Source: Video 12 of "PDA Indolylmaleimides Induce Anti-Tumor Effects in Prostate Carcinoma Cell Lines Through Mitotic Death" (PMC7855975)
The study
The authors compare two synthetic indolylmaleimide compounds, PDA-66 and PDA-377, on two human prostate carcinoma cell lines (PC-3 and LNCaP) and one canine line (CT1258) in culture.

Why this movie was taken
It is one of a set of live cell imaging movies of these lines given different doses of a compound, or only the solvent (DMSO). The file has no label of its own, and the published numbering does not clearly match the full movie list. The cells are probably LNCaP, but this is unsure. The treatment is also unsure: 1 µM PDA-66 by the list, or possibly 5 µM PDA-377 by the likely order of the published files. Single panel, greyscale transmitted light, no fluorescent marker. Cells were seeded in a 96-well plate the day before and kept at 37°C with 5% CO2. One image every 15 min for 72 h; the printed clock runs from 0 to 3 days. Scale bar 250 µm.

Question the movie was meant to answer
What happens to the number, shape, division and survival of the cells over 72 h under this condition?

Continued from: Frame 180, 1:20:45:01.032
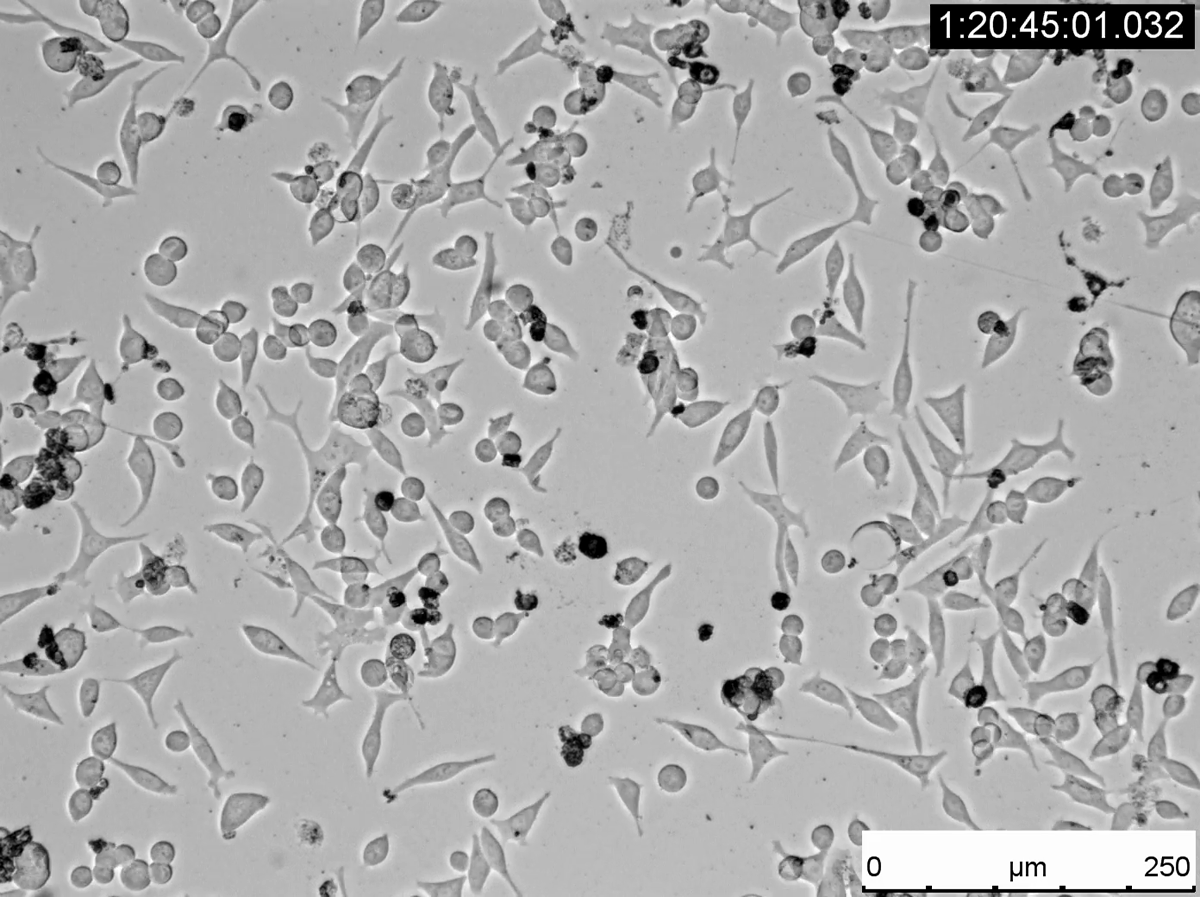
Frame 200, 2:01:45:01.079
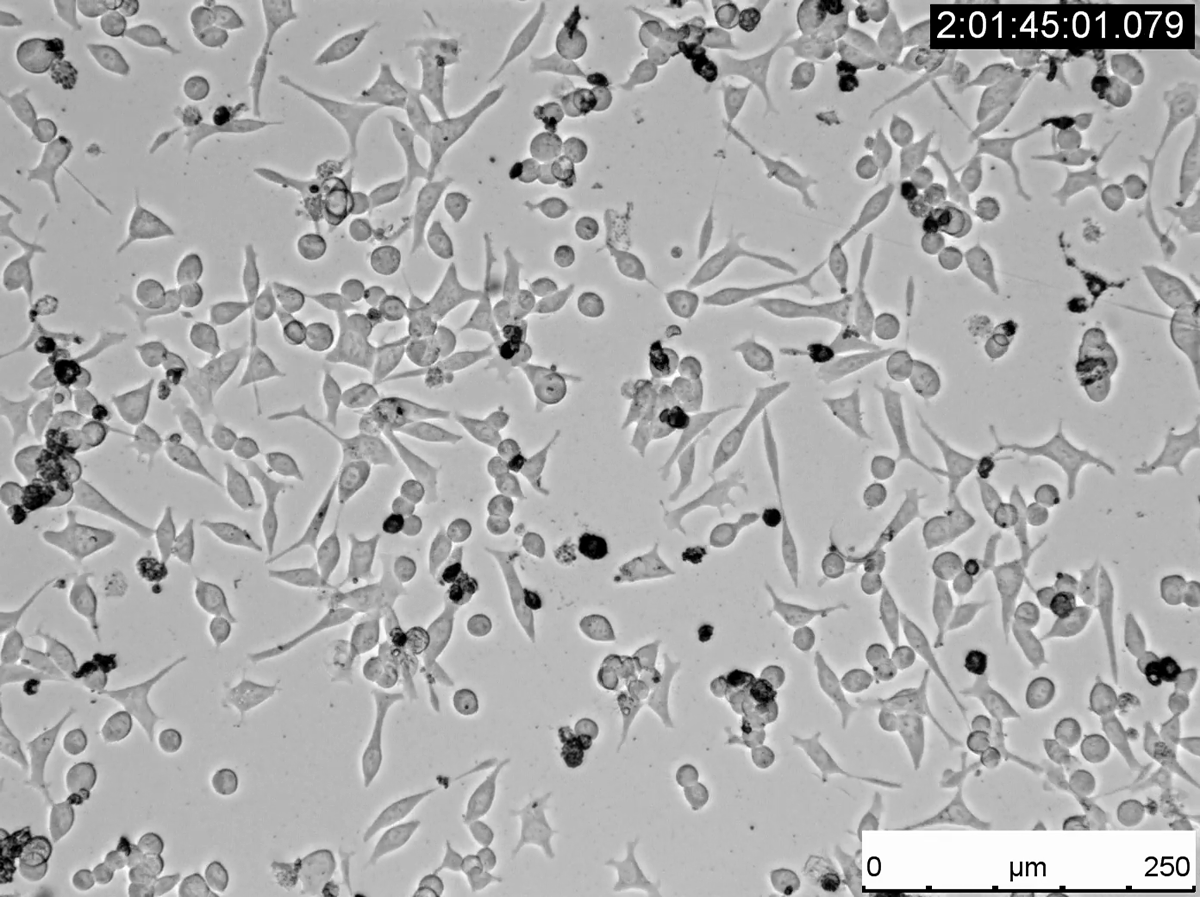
The cells are again shifting from rounded clumps toward spread, gripping shapes, and a rounded or granular look does not doom them. Near the centre, an isolated sphere starts to taper by 46.5 h, becomes a pale, ragged sheet by 48 h and is still spread at 49.75 h. It had been round since at least 31 h and never divided, so long rounding here reflects reversible loss of grip. Integrin adhesion and actin protrusion probably recover together.

Just below, a granular, speckled cell flattens, draws in against dark debris at 49 h, then re-spreads free of it. In the main cluster, the large inclusion-bearing sphere appears to have become a tapered, speckled cell, weakening the reading of terminal injury.

Another attached cell reaches a dark corpse by 47.25 h and carries it as it becomes a spindle, through adhesion or partial engulfment. Right of centre, a tapered cell bearing a dark body and a small granular sphere has two companions with opposite fates. The small sphere lyses into granules by 46.75 h. The tapered cell rounds by 45.75 h, swells, and is two spheres by 47.25 h, so it probably divides within about 1.5 h while still carrying the corpse. Scattered death and division therefore continue side by side.

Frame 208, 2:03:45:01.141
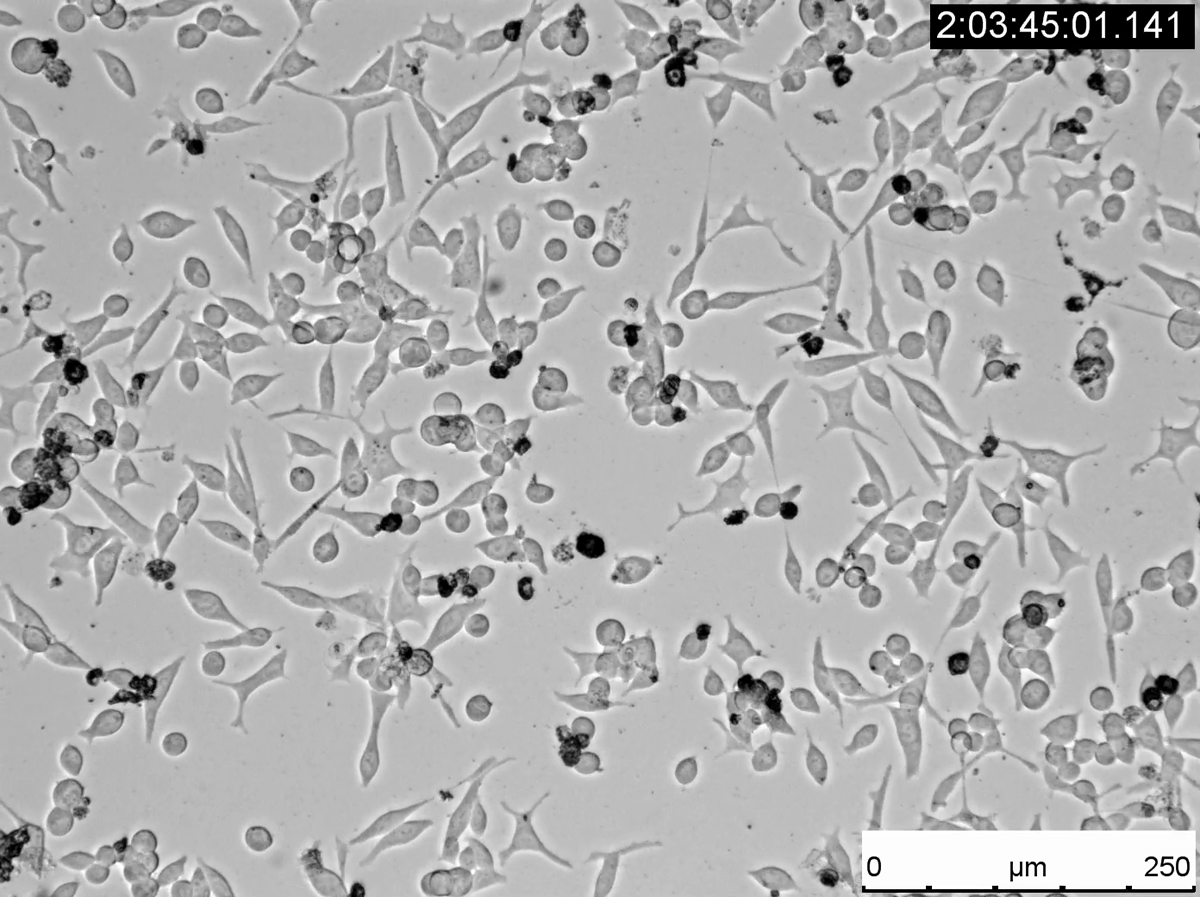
The cells remain in near balance between substrate grip and contraction, and most of the change here is polarisation. Right of centre, a broad oval cell tapers within 15 min and is a spindle by 50.5 h. Of two touching spheres beneath it, one tapers while the other stays round, so re-adhesion differs even between neighbours. A two-armed flat cell below them narrows to a spindle, then shortens into a star beside a dark-bodied clump by 51.75 h. Actin protrusion and myosin contraction probably drive these quick switches, which require a working cytoskeleton.

Near the central dark corpse, the speckled cell draws in, turns pale and ragged at 51 h, then is oval again, another sign that paleness need not mean lysis. In the main cluster, the large speckled cell seems to have rounded again, so its recovery was not lasting.

The isolated pair below centre tapers by about 51 h, perhaps daughters re-spreading. I could not trace a complete new mitosis, and loss remains scattered.

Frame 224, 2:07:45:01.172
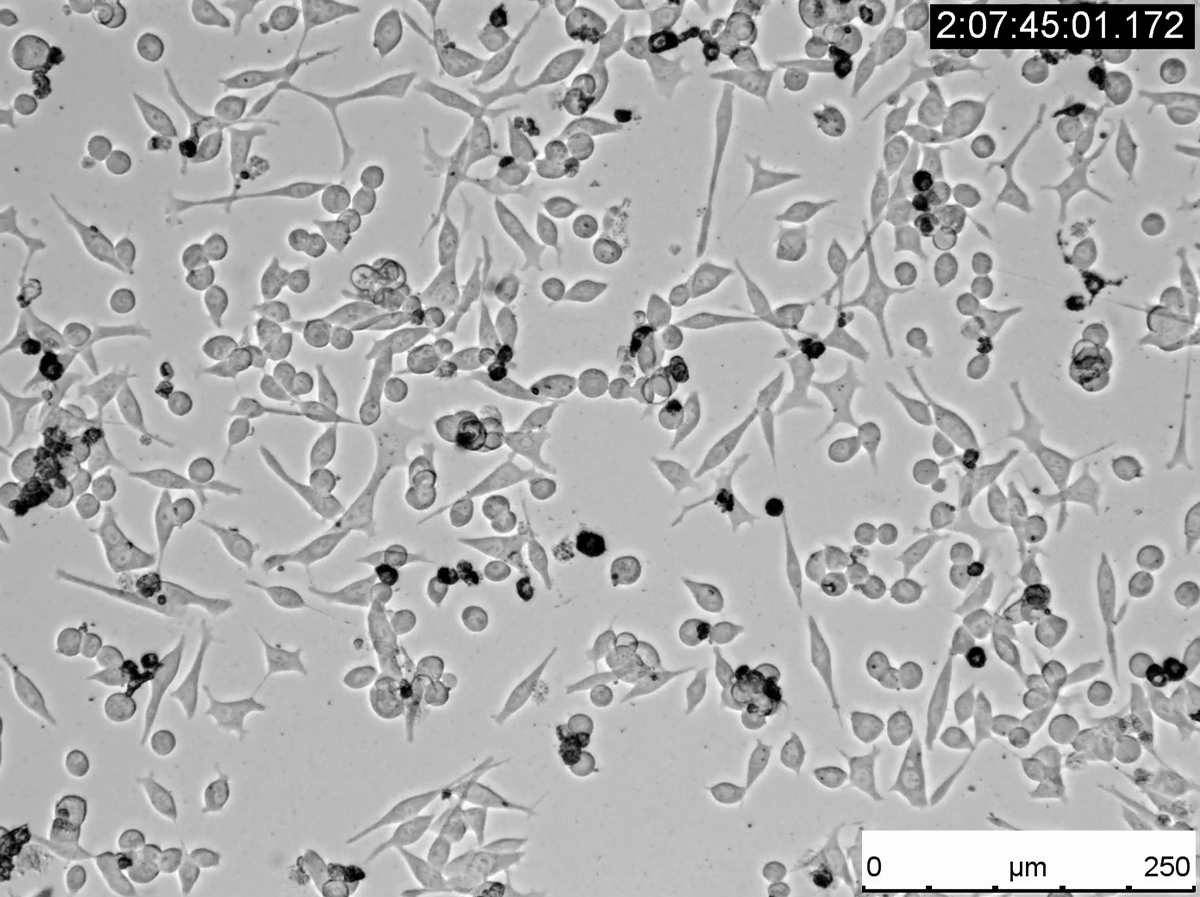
The cells are trading grip between neighbours, some polarising strongly while others round and pile up. Left of centre, cells gather and round against a dark corpse by 53 h, then flatten from about 54.5 h into long arms on either side of it. They probably adhere to the dead material or partly engulf it without losing the ability to spread. Nearby, a pale, speckled sheet narrows into a long strip, and right of centre another cell has drawn out to roughly 130 µm by 53.75 h and stays extended, so microtubules and actin still support stable elongation.

Other cells retract. Two spindles at lower left, apparently joined by a strand, round up by 55 h, and the clump below them becomes compact after a pale, ragged phase. Spheres in the main cluster now sit stacked on each other.

At upper left one mitosis can be followed from start to end: a tapered cell rounds within 15 min by 53.25 h, holds a diameter of about 24 µm, and cleaves at 55.25 h into two equal spheres of about 18 µm. Two hours from rounding to cleavage is somewhat long but not arrested. No wave of death appears.

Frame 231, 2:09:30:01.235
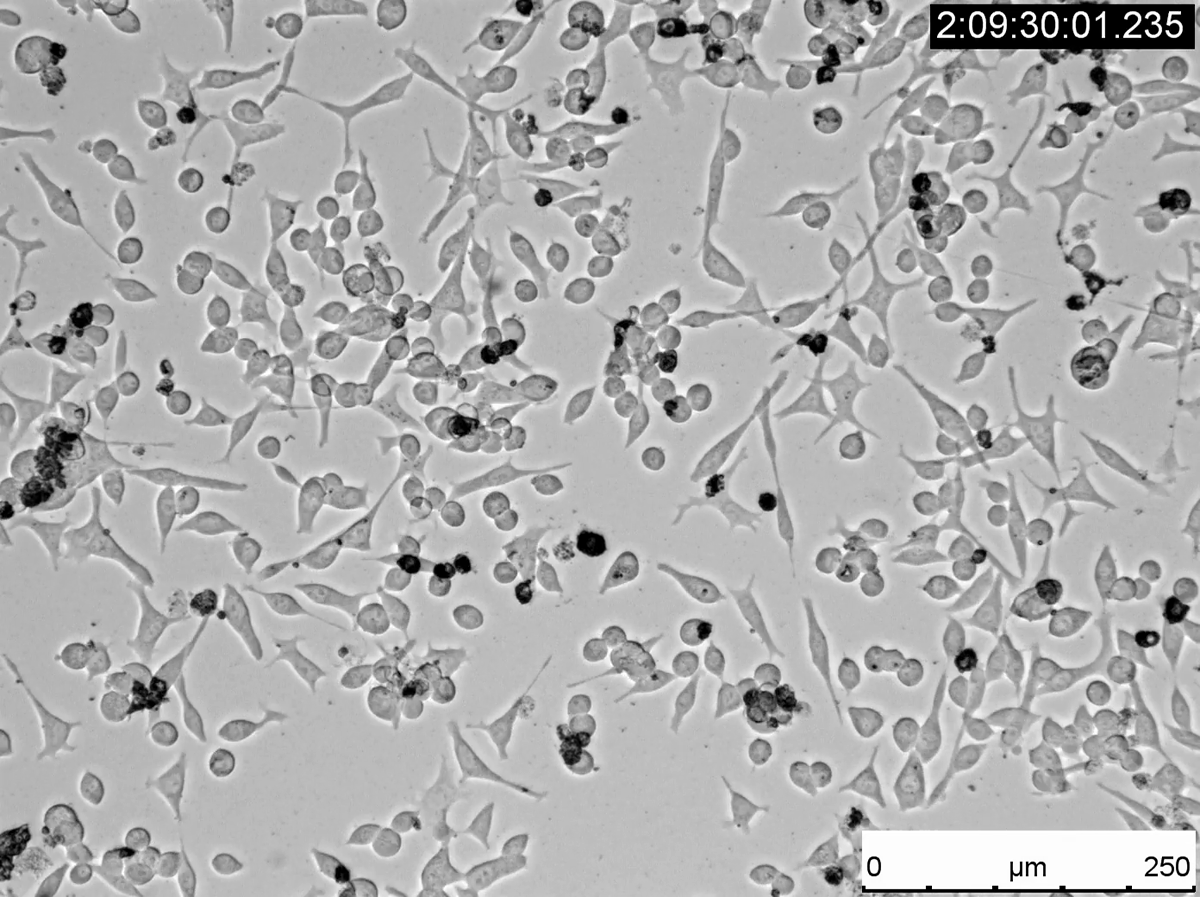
The cells mainly exchange partners and redistribute their grip. Left of centre, the long arms around a dark corpse do not last: the corpse shifts about 50 µm within 30 min and the cells beside it become separate, shorter shapes. Such a fast shift probably reflects recoil under myosin tension after an arm lets go. At the centre, a chain of round cells bridging two clumps breaks at roughly 56.5 h, leaving a tighter group of spheres around dead material.

Other cells polarise: far right, an isolated oval cell becomes a spindle by about 56.5 h and keeps lengthening. The 130 µm cell shortens and thickens around 56.5 h, then extends again, so I overstated its stability. At upper left, one of the probable daughters starts to taper, consistent with re-spreading after division.

A stacked group at right becomes a large sphere with dark contents, perhaps engulfment, though overlap is possible. I could not trace a new division, and no burst of death is evident.

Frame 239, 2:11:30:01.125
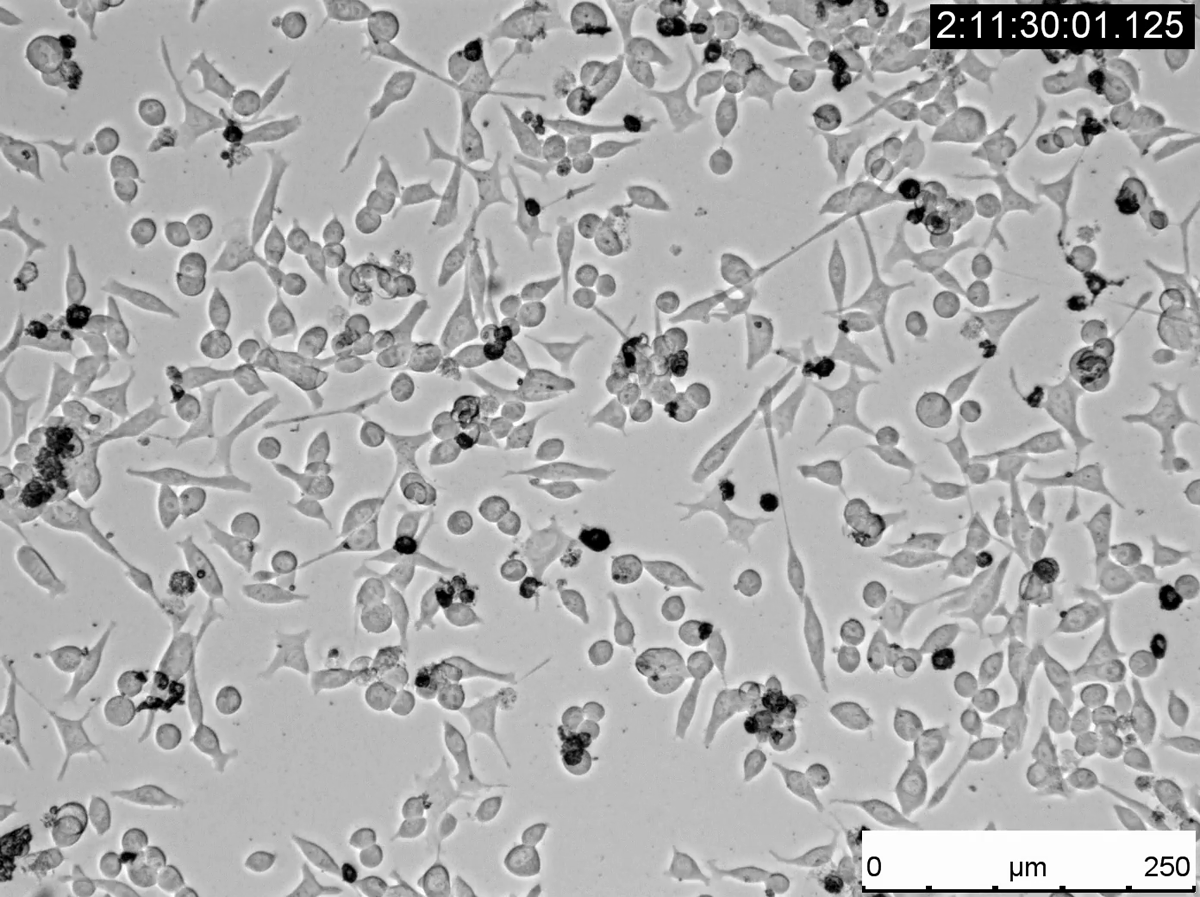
The cells are pulling against one another through long processes, and some bridges hold while others fail. At top centre, the roughly 130 µm cell forms a vertical bridge between neighbours until about 59.25 h, then breaks by 59.5 h, leaving shorter, rounder bodies, probably as contraction overcomes one attachment. In contrast, a straight process of about 115 µm persists between cells near the right-hand clump, and another long cell right of centre shifts its body away from its anchor, leaving a thin tail that probably resists tension.

Right of centre, a large spindle becomes a smooth sphere about 25 µm wide within 15 min by 59.5 h; the speed and clean outline suit mitotic entry. Below centre, a ragged speckled cell contracts into a large oval as its neighbours separate. At upper left, the two daughters briefly become three touching bodies, because a small spindle from below crawls up and docks at 58 h; one of the three moves off again by 58.5 h. Such encounters raise local counts without division.

Some dark corpses break into smaller pieces by 59.25 h, but no broader wave of death appears. The large sphere at right keeps its dark contents, making transient overlap less likely.

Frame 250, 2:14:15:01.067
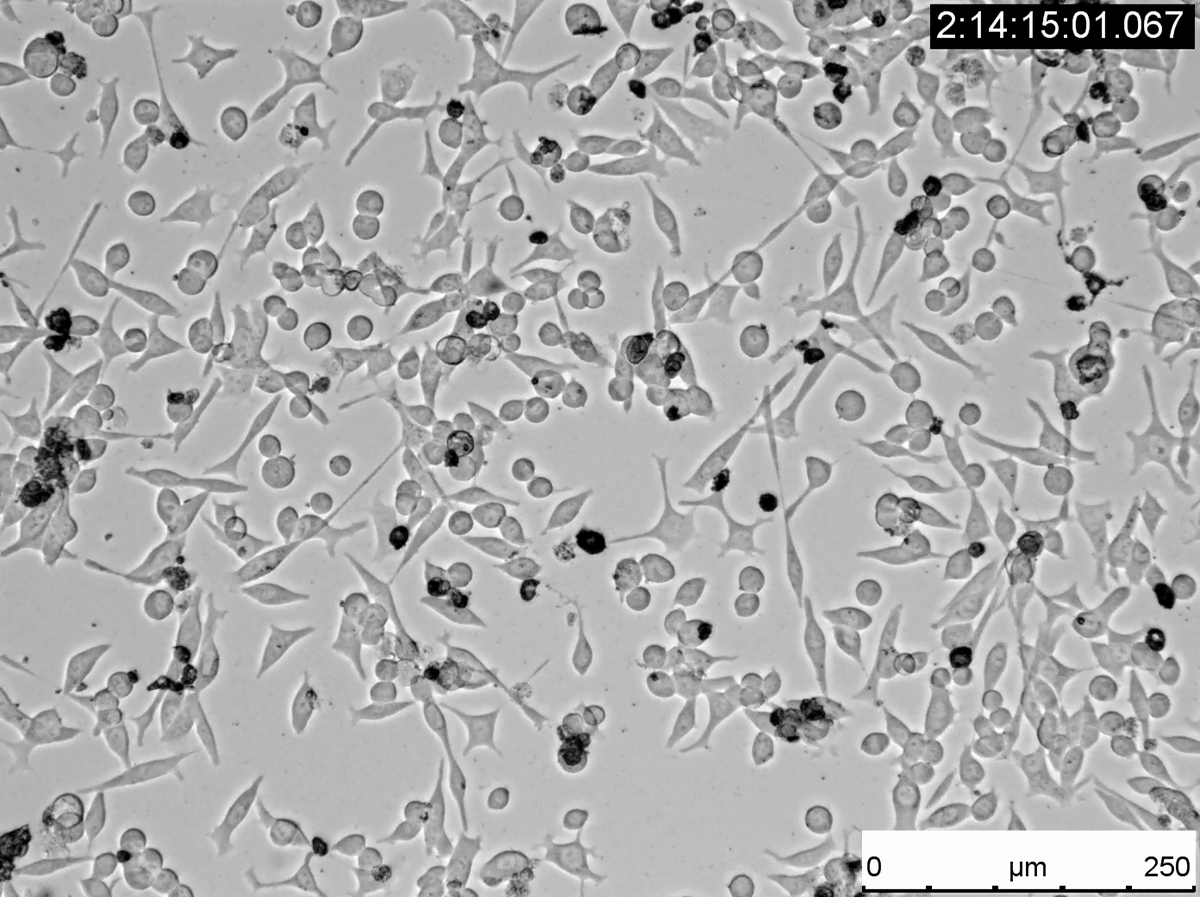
The cells are still dividing, and some are crawling quickly between clusters. Right of centre, the large sphere that formed at 59.5 h shows a faint bar across its middle from 59.75 h, probably the metaphase plate, and is two cells by 60.75 h. That is a prompt mitosis of about 1.25 h. Below centre, a spindle that rounded by 59.5 h is still a single sphere of about 20 µm; an oval neighbour leaves a corpse-bearing cell and docks on it at 62 h, so this pair is an encounter.

In the open space below the central cluster, an elongated cell fans out a broad front at 60–60.25 h, then releases its rear within 15 min and contracts into a star at its leading end, moving its body about 55 µm. It then lengthens and reaches its star-shaped neighbour by 62.25 h, a sequence that probably needs actin protrusion in front and myosin-driven release behind. Another cell pulls away from dark debris, trailing a thin beaded strand, likely a retraction fibre.

Nearby, a pale ragged cell rounds within 30 min, while the large speckled oval gives way to smaller, flatter shapes, perhaps several overlapping cells coming apart. Cells in the central cluster flatten around dead material, and no wave of death appears.

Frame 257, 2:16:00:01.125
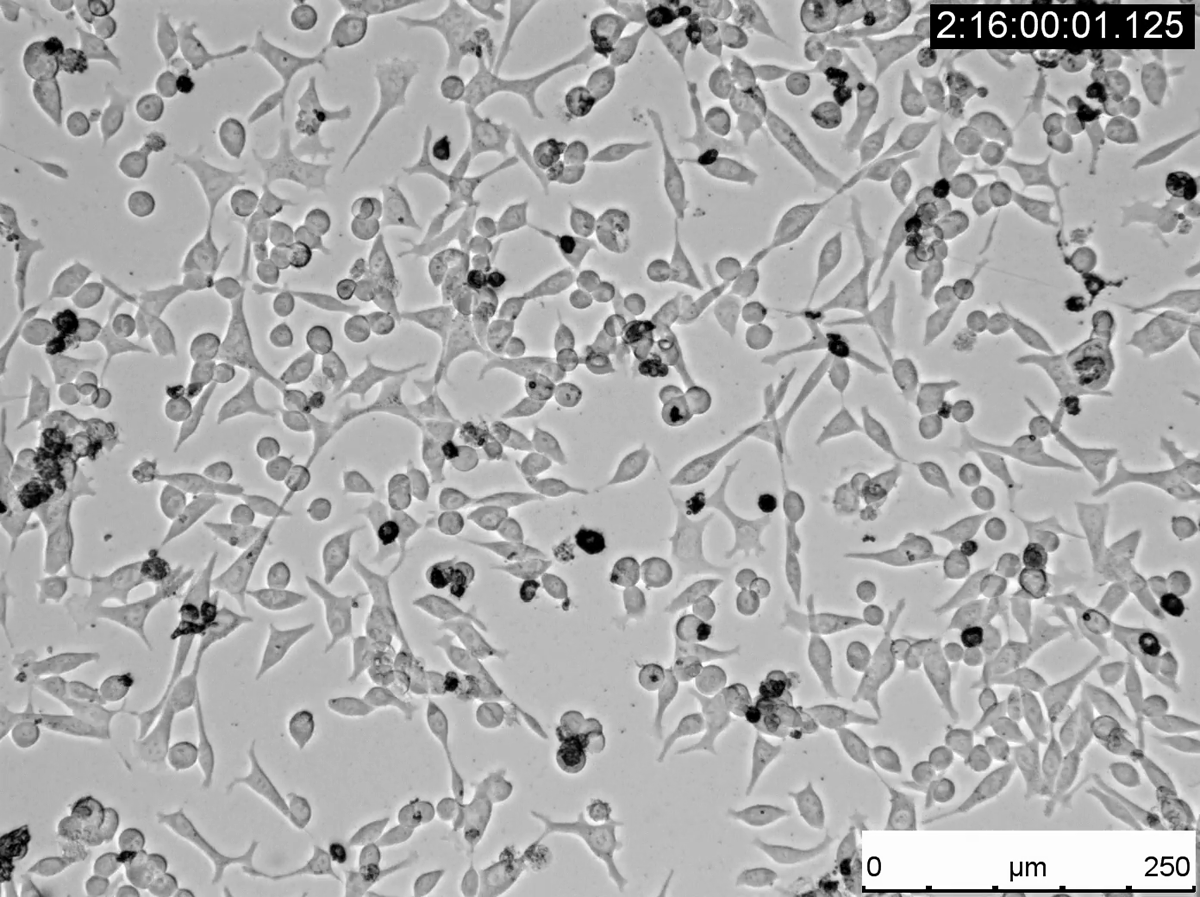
The cells' connecting processes are carrying real tension. The cell below centre that had pulled away from dark debris on a thin beaded strand now travels back along it, roughly 45 µm over the interval. Its escape was therefore not complete, and the tether probably contracted as its own grip weakened. At upper left, a corpse at the end of a long process jumps about 40 µm toward its attached cell within 15 min, consistent with stored myosin tension.

Spreading continues: the star-shaped cell near the centre loses its arm on a corpse and broadens into a pale sheet, and cells left of the central cluster flatten into wide polygons.

One death is clear: a sphere with dark contents left of centre turns granular and fragments within 45 min, by apoptosis or lysis. A vacuolated clump right of centre also turns ragged and granular by 64 h, but living cells here have looked pale and ragged before, so its fate is open.

Of the docked pair below centre, the upper sphere splits into two smaller spheres at 63.75 h, giving three lobes. This is a division about 4.5 h after that cell rounded. The wait exceeds the hour or so of the spindle that divided right of centre, so either its mitosis was slow or it lost grip before entering mitosis.

